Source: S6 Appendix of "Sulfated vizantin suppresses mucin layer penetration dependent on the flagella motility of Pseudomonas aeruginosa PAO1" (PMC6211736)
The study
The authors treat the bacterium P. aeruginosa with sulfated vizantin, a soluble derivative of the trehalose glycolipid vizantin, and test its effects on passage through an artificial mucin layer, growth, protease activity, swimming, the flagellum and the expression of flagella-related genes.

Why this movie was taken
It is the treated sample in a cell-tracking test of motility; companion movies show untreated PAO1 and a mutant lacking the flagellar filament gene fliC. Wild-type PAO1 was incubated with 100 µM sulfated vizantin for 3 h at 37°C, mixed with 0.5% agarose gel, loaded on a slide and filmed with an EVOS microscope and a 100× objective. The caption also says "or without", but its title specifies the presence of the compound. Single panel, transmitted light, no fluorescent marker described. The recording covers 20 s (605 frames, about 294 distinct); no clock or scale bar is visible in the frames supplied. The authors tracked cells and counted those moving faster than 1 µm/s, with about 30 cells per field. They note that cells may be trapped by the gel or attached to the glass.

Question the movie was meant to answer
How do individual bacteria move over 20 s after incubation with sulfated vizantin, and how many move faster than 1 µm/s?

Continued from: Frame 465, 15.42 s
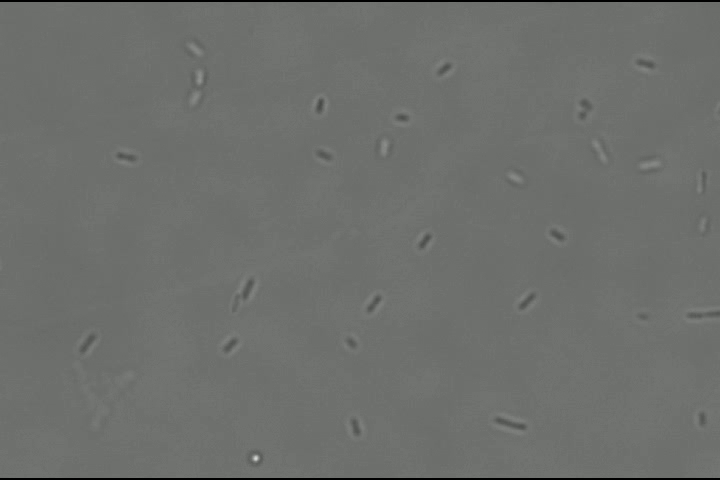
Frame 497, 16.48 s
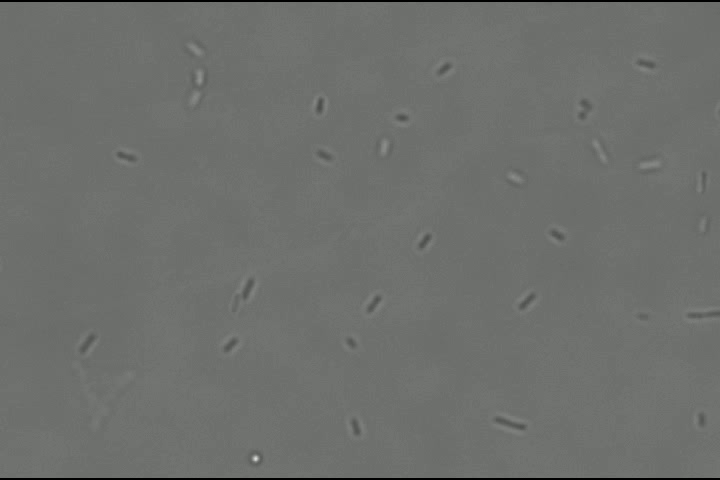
The treated cells stay confined, and the one that hopped shows no second run. It keeps its place in the upper middle during this 1.1 s, although its earlier pace would have carried it almost three body lengths. Its pause now lasts about 2.7 s while it continues to rock about a fixed centre, which strengthens the case that gel or glass holds it again, whether or not its motor is turning.

The hop therefore fills only about 0.9 s of the 16.5 s recorded. If the rod is about 2 µm long, its path of roughly 6 µm averages near 0.4 µm/s over the whole record, below the 1 µm/s cutoff, although its speed during the hop was well above it. Whether this cell counts as motile thus depends on the averaging time.

The isolated left-hand rod flattens and tilts repeatedly and ends several degrees steeper, still about a fixed centre, as thermal rocking would produce. The other cells that can be followed hold their places.

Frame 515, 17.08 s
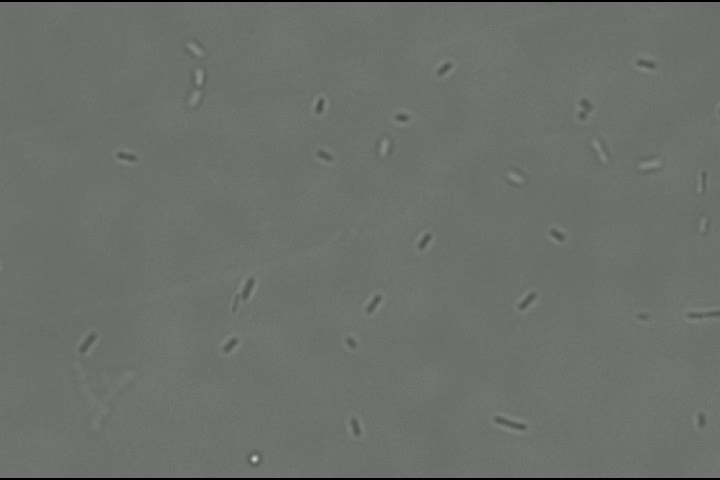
The treated cells again stay where they are: during this 0.6 s, in which 1 µm/s would carry a cell only about a third of a body length, no rod that can be followed travels or escapes. The cell that hopped rocks by several degrees but makes no second run, so its halt now exceeds 3 s, nearly four times as long as the hop itself. That supports renewed holding by gel or glass, with the motor's state still unknown.

The isolated left-hand rod flattens by several degrees within 0.2 s, tilts partly back by 16.98 s and ends somewhat flatter, its centre fixed, as thermal rocking would produce.

The touching pair stays rigidly together. Its lower member is thinner and paler than its partner, probably because it lies at another depth, although loss of cytoplasm could look similar. Without a viability marker, an immobile cell cannot be assumed to be energised.

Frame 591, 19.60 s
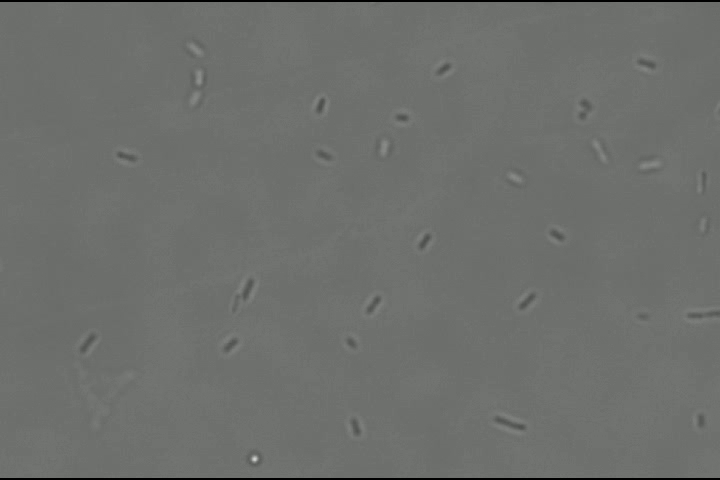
The treated cells finish the record held in place. In these 2.5 s a cell moving steadily at 1 µm/s would cover more than one body length, yet no rod that can be followed travels, and the touching pair keeps its contact and angle. The isolated left-hand rod only rocks, ending a few degrees steeper about a fixed centre. The cell that hopped makes no second run either; it pivots about a fixed centre, once by some 20°, so its halt, now over 5 s, again points to gel or glass holding it loosely.

Over nearly 20 s, about one cell in thirty clearly made a run above 1 µm/s, and only during a hop of about 1 s. That hop suggests that at least one treated cell probably kept a working flagellum. The others may have lost their filaments, have stalled or weak motors, or be pushing against a trap. Sulfated vizantin could thus have reduced swimming, but only untreated and *fliC*-mutant cells in the same gel can show how much of this stillness comes from the compound.

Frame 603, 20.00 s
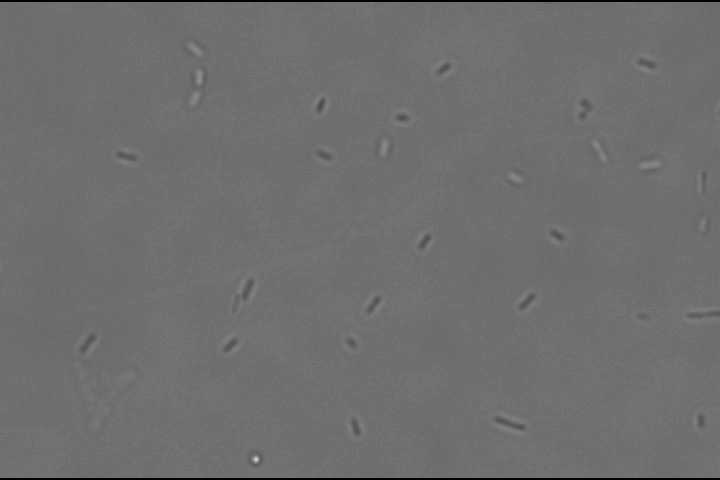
The treated cells end the movie as they spent most of it, held in place. In these last 0.4 s, drift at 1 µm/s would cover only about a fifth of a body length, so the stillness mainly rules out a late fast run. The isolated left-hand rod flattens by a few degrees about a fixed centre, and the small round body near the lower edge shifts slightly, both within the range of thermal motion. The touching pair and its neighbours keep their positions and headings. No rod in the upper middle travels, so the halt of the cell that hopped lasts about 6 s, to the end of the record.

The final count remains about one brief hopper among roughly thirty cells. From so few cells, the true fraction able to hop in 20 s could be several times higher, and how far sulfated vizantin, rather than trapping, lowers it still depends on the companion movies.

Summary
*P. aeruginosa* swims by rotating a polar flagellum. In gel, it must also find open space, so a still cell may lack propulsion or be trapped. Almost all of the roughly 30 treated cells stayed in place from 0 to 20 s. A few rocked by several degrees about fixed centres, over a second or more less than a free rod would turn by Brownian motion, so agarose or glass probably held them. A few made a single small turn and kept it (near 3.8, 5.2 and 14.8 s). The long, probably dividing rod crept one way, about ten degrees by 4.45 s and six more by the end.

The exception was a reversed-contrast rod in the upper middle. It rocked in place, slipped out and back at about 6.6 s and further at about 9.5 s, then broke away in the same direction between 12.96 and 13.09 s. It curved through about three body lengths by roughly 13.8 s. Its contrast reversed on the way, leading end first, probably because it tipped and changed depth. It then rocked about a fixed centre to the end. Travel for nearly a second favours a working flagellum over one sudden release, but the filament was never visible.

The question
After incubation with sulfated vizantin, nearly all cells rock or stay still. About one in thirty clearly makes a run above 1 µm/s: the hopper, which averaged roughly 6–7 µm/s while travelling (assuming 2 µm rods) but only about 0.3 µm/s over the whole record. The count is therefore one by hop speed and none by 20 s average. The frames at 12.96–13.8 s show the hop, and 20.00 s shows it still halted.

The movie answers the descriptive question clearly for traceable cells, apart from that choice of averaging. The companion movies help with the cause. Untreated cells make dozens of runs in the same type of gel, with peak speeds typically near seven body lengths per second, while no *fliC* cell travels. The treated field therefore looks much closer to the flagellum-less one, and trapping alone is a less likely explanation. One movie per condition, and many blurred, deeper cells in the untreated one, leave differences between preparations possible. Lost filaments and stalled motors also remain unseparated.

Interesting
1. *A hop after 13 s of confinement, preceded by two slips the same way.* The cell may have kept a working flagellum and repeatedly tried one opening, or diffused in a pocket open on one side until its motor restarted. I am moderately confident of propulsion, but not of what triggered it. Labelled filaments, longer recordings, and *fliC* and pilus mutants in the same gel would test this.

2. *Unequal freedom among neighbours.* The isolated left-hand rod rocked throughout while others hardly turned, and no cell in the *fliC* movie rocked as strongly. Cells may differ in pocket size, adhesion or weak motor torque. The difference is clear, its cause is not. Comparing rocking before and after a proton uncoupler, and in fixed cells, would separate thermal from motor-driven movement, while depth scans would identify glass contact.

3. *A thin, pale partner in the touching pair.* It keeps this look throughout, unlike its neighbour. It could be a damaged cell that has lost cytoplasm, or merely lie at another depth. My confidence in damage is low. A focal series with membrane-integrity and membrane-potential dyes would decide, and would show whether still cells are energised.

